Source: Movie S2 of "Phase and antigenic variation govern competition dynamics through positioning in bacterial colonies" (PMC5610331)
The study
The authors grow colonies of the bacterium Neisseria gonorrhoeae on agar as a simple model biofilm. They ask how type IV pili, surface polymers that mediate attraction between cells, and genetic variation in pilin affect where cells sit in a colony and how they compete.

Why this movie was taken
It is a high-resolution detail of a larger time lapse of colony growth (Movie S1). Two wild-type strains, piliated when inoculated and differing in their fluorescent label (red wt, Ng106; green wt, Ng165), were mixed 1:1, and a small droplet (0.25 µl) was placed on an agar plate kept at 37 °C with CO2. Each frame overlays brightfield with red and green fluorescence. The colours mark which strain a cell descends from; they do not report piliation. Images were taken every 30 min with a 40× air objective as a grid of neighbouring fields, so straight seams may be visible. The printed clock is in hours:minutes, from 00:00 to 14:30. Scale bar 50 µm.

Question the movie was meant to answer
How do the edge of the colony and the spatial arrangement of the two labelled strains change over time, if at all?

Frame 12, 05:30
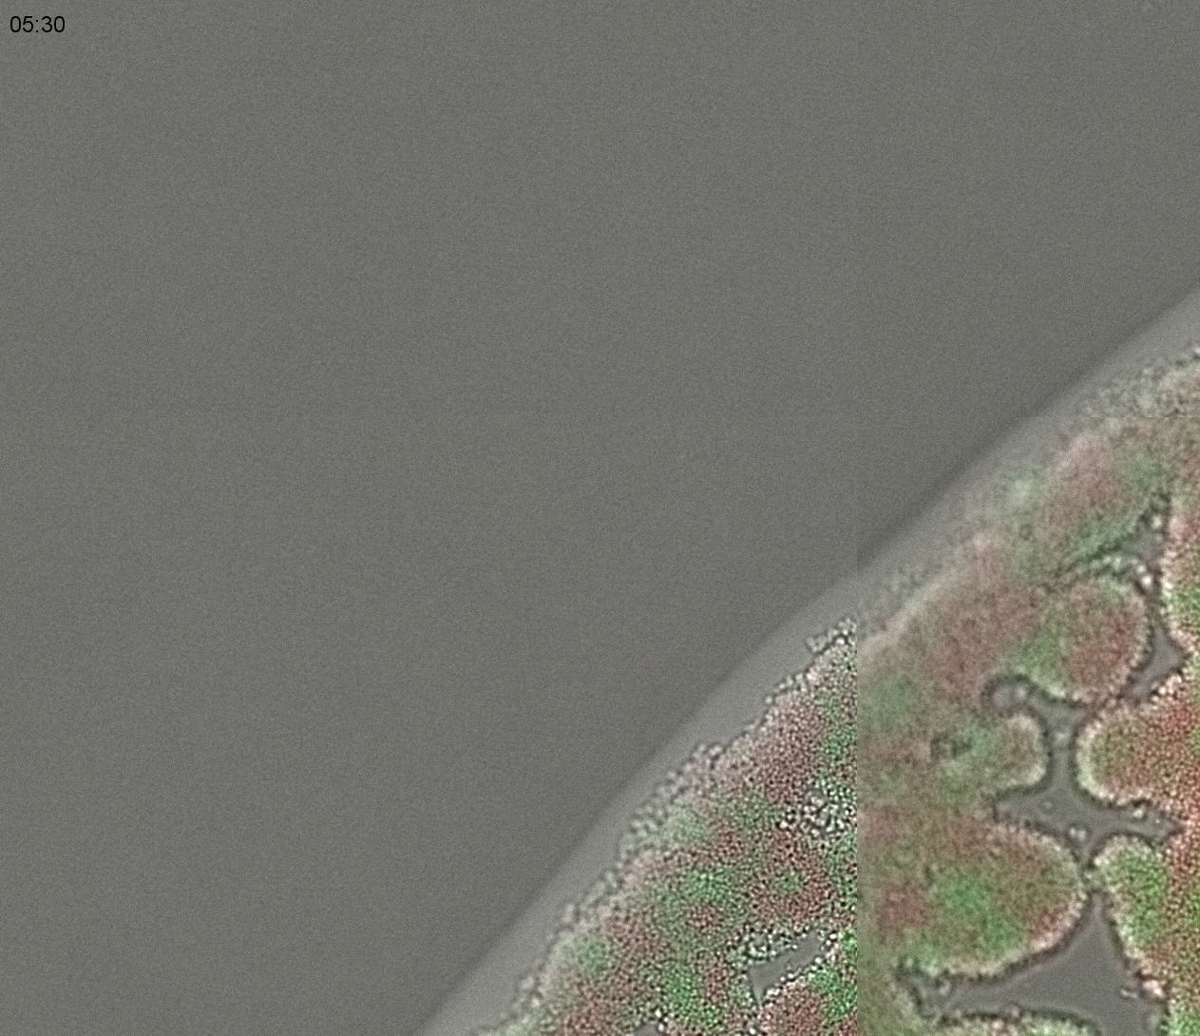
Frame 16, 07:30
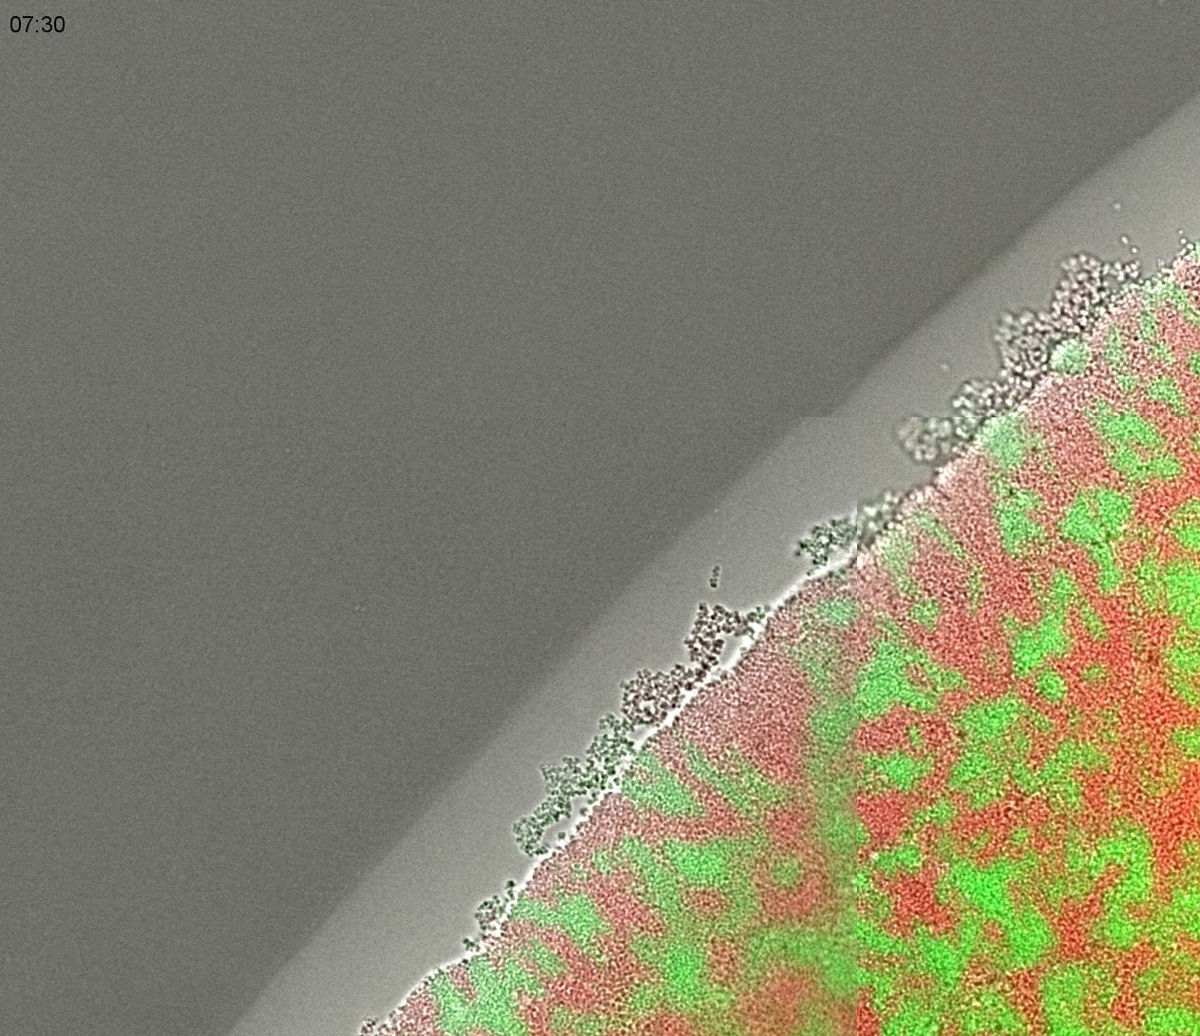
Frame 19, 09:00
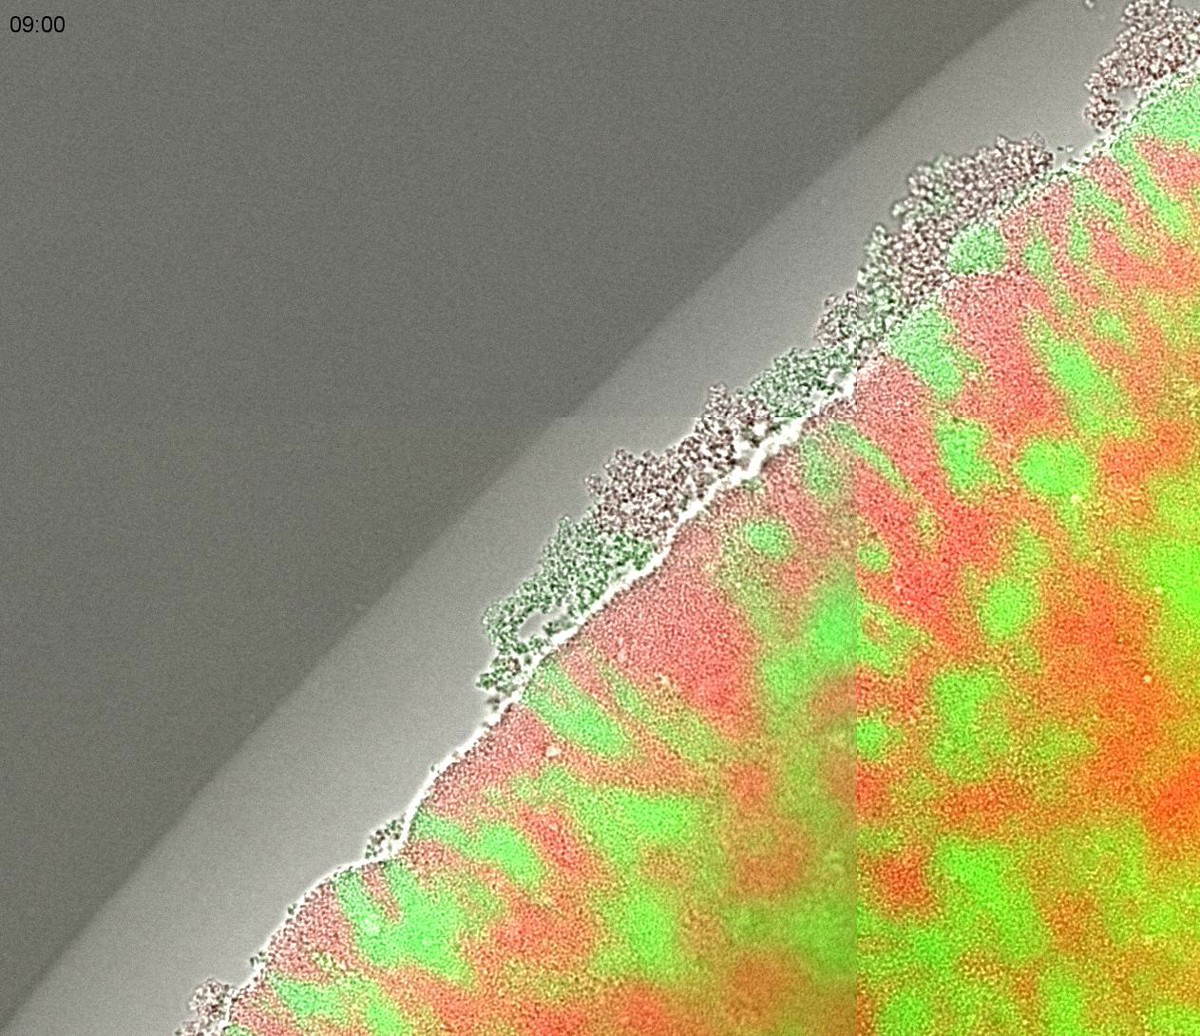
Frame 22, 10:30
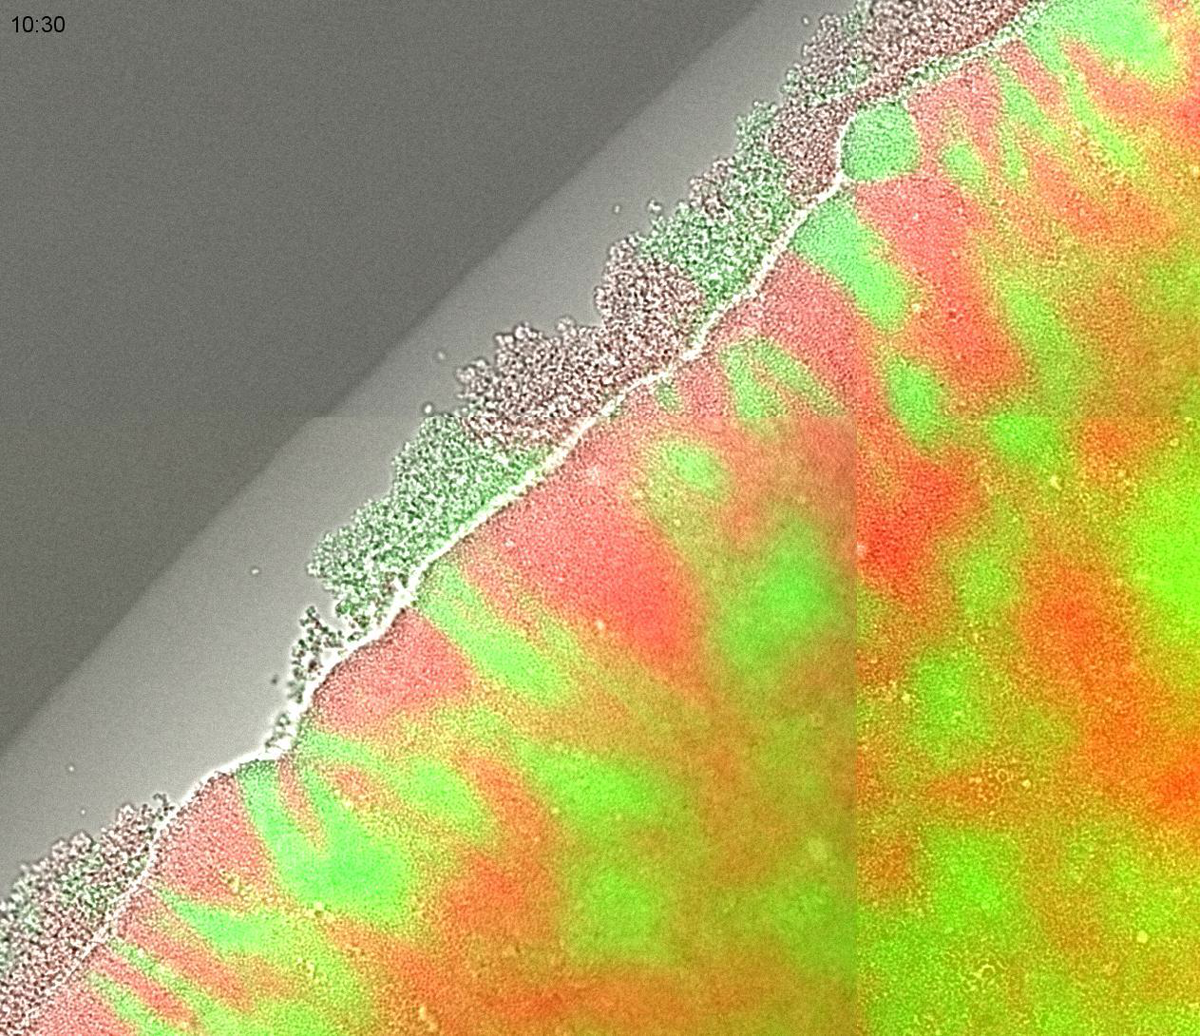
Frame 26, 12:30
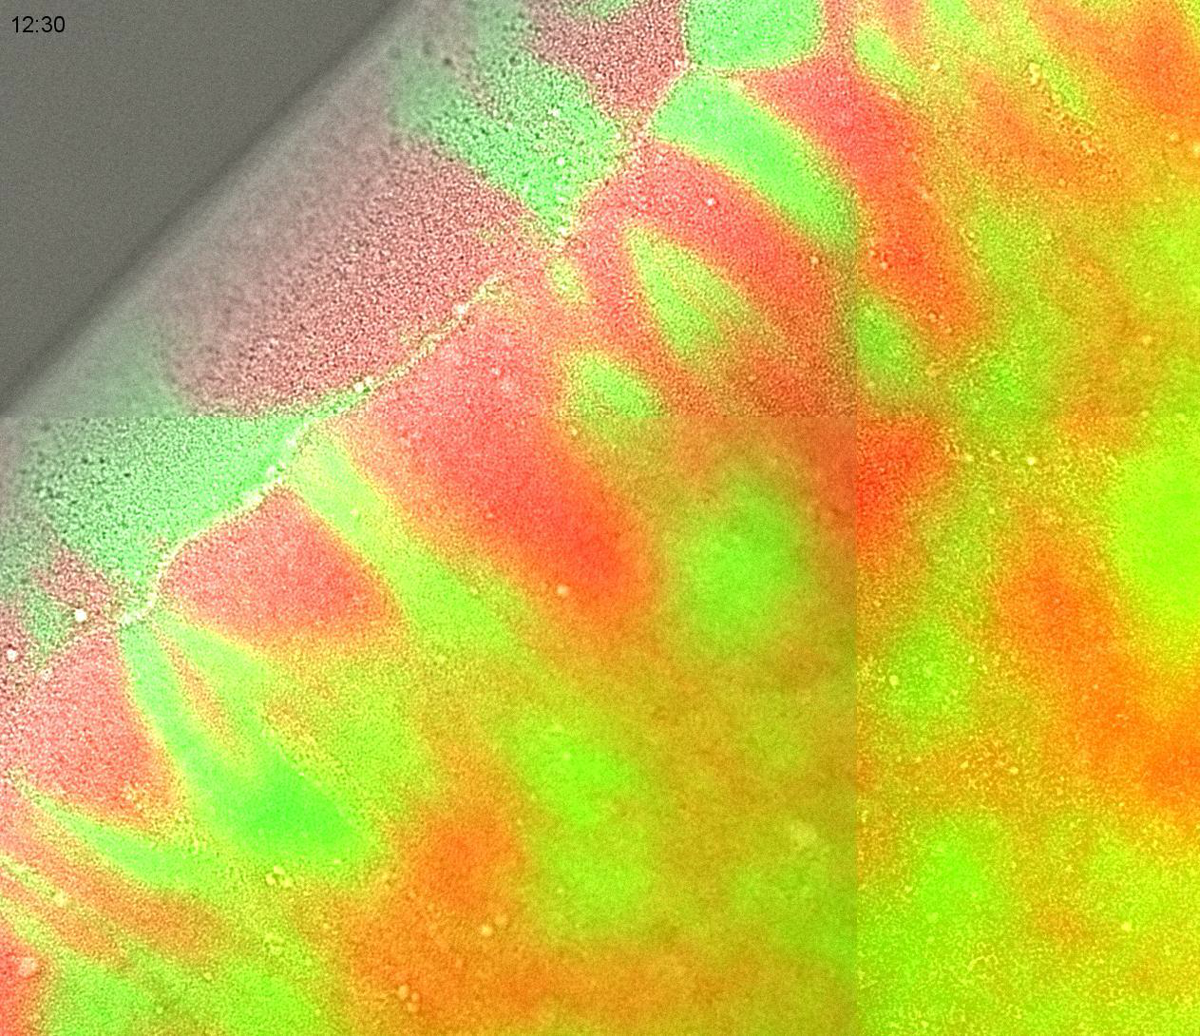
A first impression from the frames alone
A wet-looking film spreads ahead of the cells, and the outer limit seems to speed up once the fringe fills it. Frames: a smooth band precedes any clear cell advance, widens to more than 40 µm by 09:00, and its outer limit moves roughly in step with the dense front for hours. Fringe cells catch its limit near 12:00. At 12:30 the flat band is replaced by a blurred cell-filled margin with a dark and bright outer line, and by the earlier note measurements the outer limit then moves at nearly 50 µm/h. Established: in some other biofilms osmotic water uptake from agar drives spreading. Inference: the film edge may set the limit for cell spreading until cells reach the contact line, after which growth or a steeper meniscus drives it. A change in focus or refraction could distort edge position.

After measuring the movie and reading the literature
Wet rim speeds up once bacteria fill it
In one colony of gonorrhoea bacteria, a wet-looking rim creeps ahead of the cells and later moves about 50% faster, and it tends to speed up earliest where the loose outer cells fill it first; whether the cells cause this is untested.

Gonococci on agar are ringed by a smooth bright band, which the authors call a putative liquid film. The question was whether its outer limit speeds up once cells fill it.

What could not be tested comes first. There is one colony, no fluid or height measurement, no piliation readout at the edge and no manipulation. Cause is therefore open.

The speed-up is real. In Movie S2 the limit advances at 29-35 µm/h from 08:00 to 12:00. The loose fringe behind it moves faster and closes the gap from 24 to about 6 µm. The limit then advances at 39 and 47 µm/h while the dense rim slows. The blurred margin at 12:30 is partly a focus change in one tile; earlier seam offsets are below 5 µm. In Movie S1, the whole of the same colony, 113 of 113 measurable directions were faster at 14-16 h than at 9-11 h, by a median factor of 1.52.

The timing is local. Where colour appears early behind the edge, the edge speeds up early: rho 0.77-0.86 with one colour measure and 0.61-0.73 with another at mid and high thresholds, against a largest shifted null of 0.48. The 120 directions are worth about 11 independent places, and the link survives leaving out any sixth. Early- and late-filling thirds had equal speeds until 11 h and differed by 7-11 µm/h at 12-13 h.

Several results weaken a simple switch. The edge slows by 3-4 µm/h before filling in 106-115 of 120 directions. The rise takes about five hours. With red-green, filling predicts timing only a little more tightly than the clock, and its lowest threshold gives rho of 0.36-0.49. Band brightness, another possible marker, gave the wrong order. Early-filling directions are still faster at 17-18 h, as expected if faster clones both arrive sooner and push harder.

So the timing link is likely; filling as its cause is about as likely as clone differences. That the film edge limits the cells is not shown: cells lie well behind it for hours.

The film is in the paper, including a ΔG4 colony with little fringe. Figs 4 and 8 show later colonies without it. I found no film speed there. The nearest paper opened is on water tension restraining B. subtilis swarms. What remains new is modest: the measured speed-up and its local timing in one gonococcal colony. Seeding a single non-piliated clone and tracking film and cells would separate the two explanations.

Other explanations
1. Common cause: faster-spreading clones fill the film sooner and also push faster (0.4, as likely as the main reading). For: early-filling directions remain faster to 17-18 h (rho about -0.7, then -0.5); the paper infers variants of differing fitness. Against: film speeds were equal before filling, which fits either account, because the clones had not yet reached the edge. Not separable here.
2. A colony-wide clock (age, nutrients, thickness) as the sole cause (0.1). For: all 113 directions speed up within a few hours and the red-green lag is hardly tighter than clock time. Against: early and late thirds differ by 7-11 µm/h at 12-13 h after being equal; slope of speed-up time on fill time 0.87-0.93 with the better signal and 0.42-0.66 with red-green, where a pure clock gives 0. A clock may contribute.
3. Focus or refraction artefact (0.05). For: a tile refocuses at 12:30. Against: earlier seam offsets below 5 µm; higher speed lasts about 10 h and starts at different times in different directions.
4. A wetting agent made by dense cells lowers edge tension: a possible mechanism for the main reading, untested.
5. Measurement coupling: fill is read relative to the tracked edge. The slowing before filling (106-115 of 120) could bring filling forward a little, so some coupling is possible; it does not create the later rise.

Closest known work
Nearest opened: PMC4616241 (passages). B. subtilis colonies hold water whose surface tension restricts expansion until density-induced surfactin weakens it; it also cites water about 30 µm ahead of E. coli swarms. Same: a water edge and cell density governing expansion. Differs: flagellated swarmers and a breach after confinement.
PMC4850448 (opened, passages): non-flagellated S. aureus extracts water from agar, floats and spreads with surfactant peptides. Same: passive spreading on extracted water. Differs: no leading film edge with two speeds in the passages read.
PMC6491038 (opened, passages): thin-film theory of swarms and biofilms with osmotic influx; no filling-triggered change in passages read.
PMC5569112 (opened, passages): osmotic expansion of V. cholerae colonies; no film ahead of cells in passages read.
PMC4613199 (opened, passages): fluid flow in B. subtilis swarms.
PMC5610331 (source, opened): the film itself.
Left as new: only the measured speed-up of the film edge in a gonococcal colony and its local timing with filling. Wu and Berg 2012 was searched for, not found to read.

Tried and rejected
The first tracker rejected every line because the background threshold was too low; fixed in a check, overlay checked. Band-brightness fall as a filling marker was noisy and censored at its floor: rho 0.47, speed-up before it by a median 0.78 h, the wrong order. It conflicts with the colour marker and was set aside for that reason, not disproved. Lowest red-green threshold: rho only 0.36-0.49. Fill at 9-9.5 h did not predict later speed, and from 14.5 h fill no longer predicts it or does so with the opposite sign (down to -0.44). Texture cell edge after 12:30 rejected for blur. Thin slow arcs in the Movie S1 speed map look like tile seams. ΔG4 edge speed from Fig. S9 not pursued: stills only.

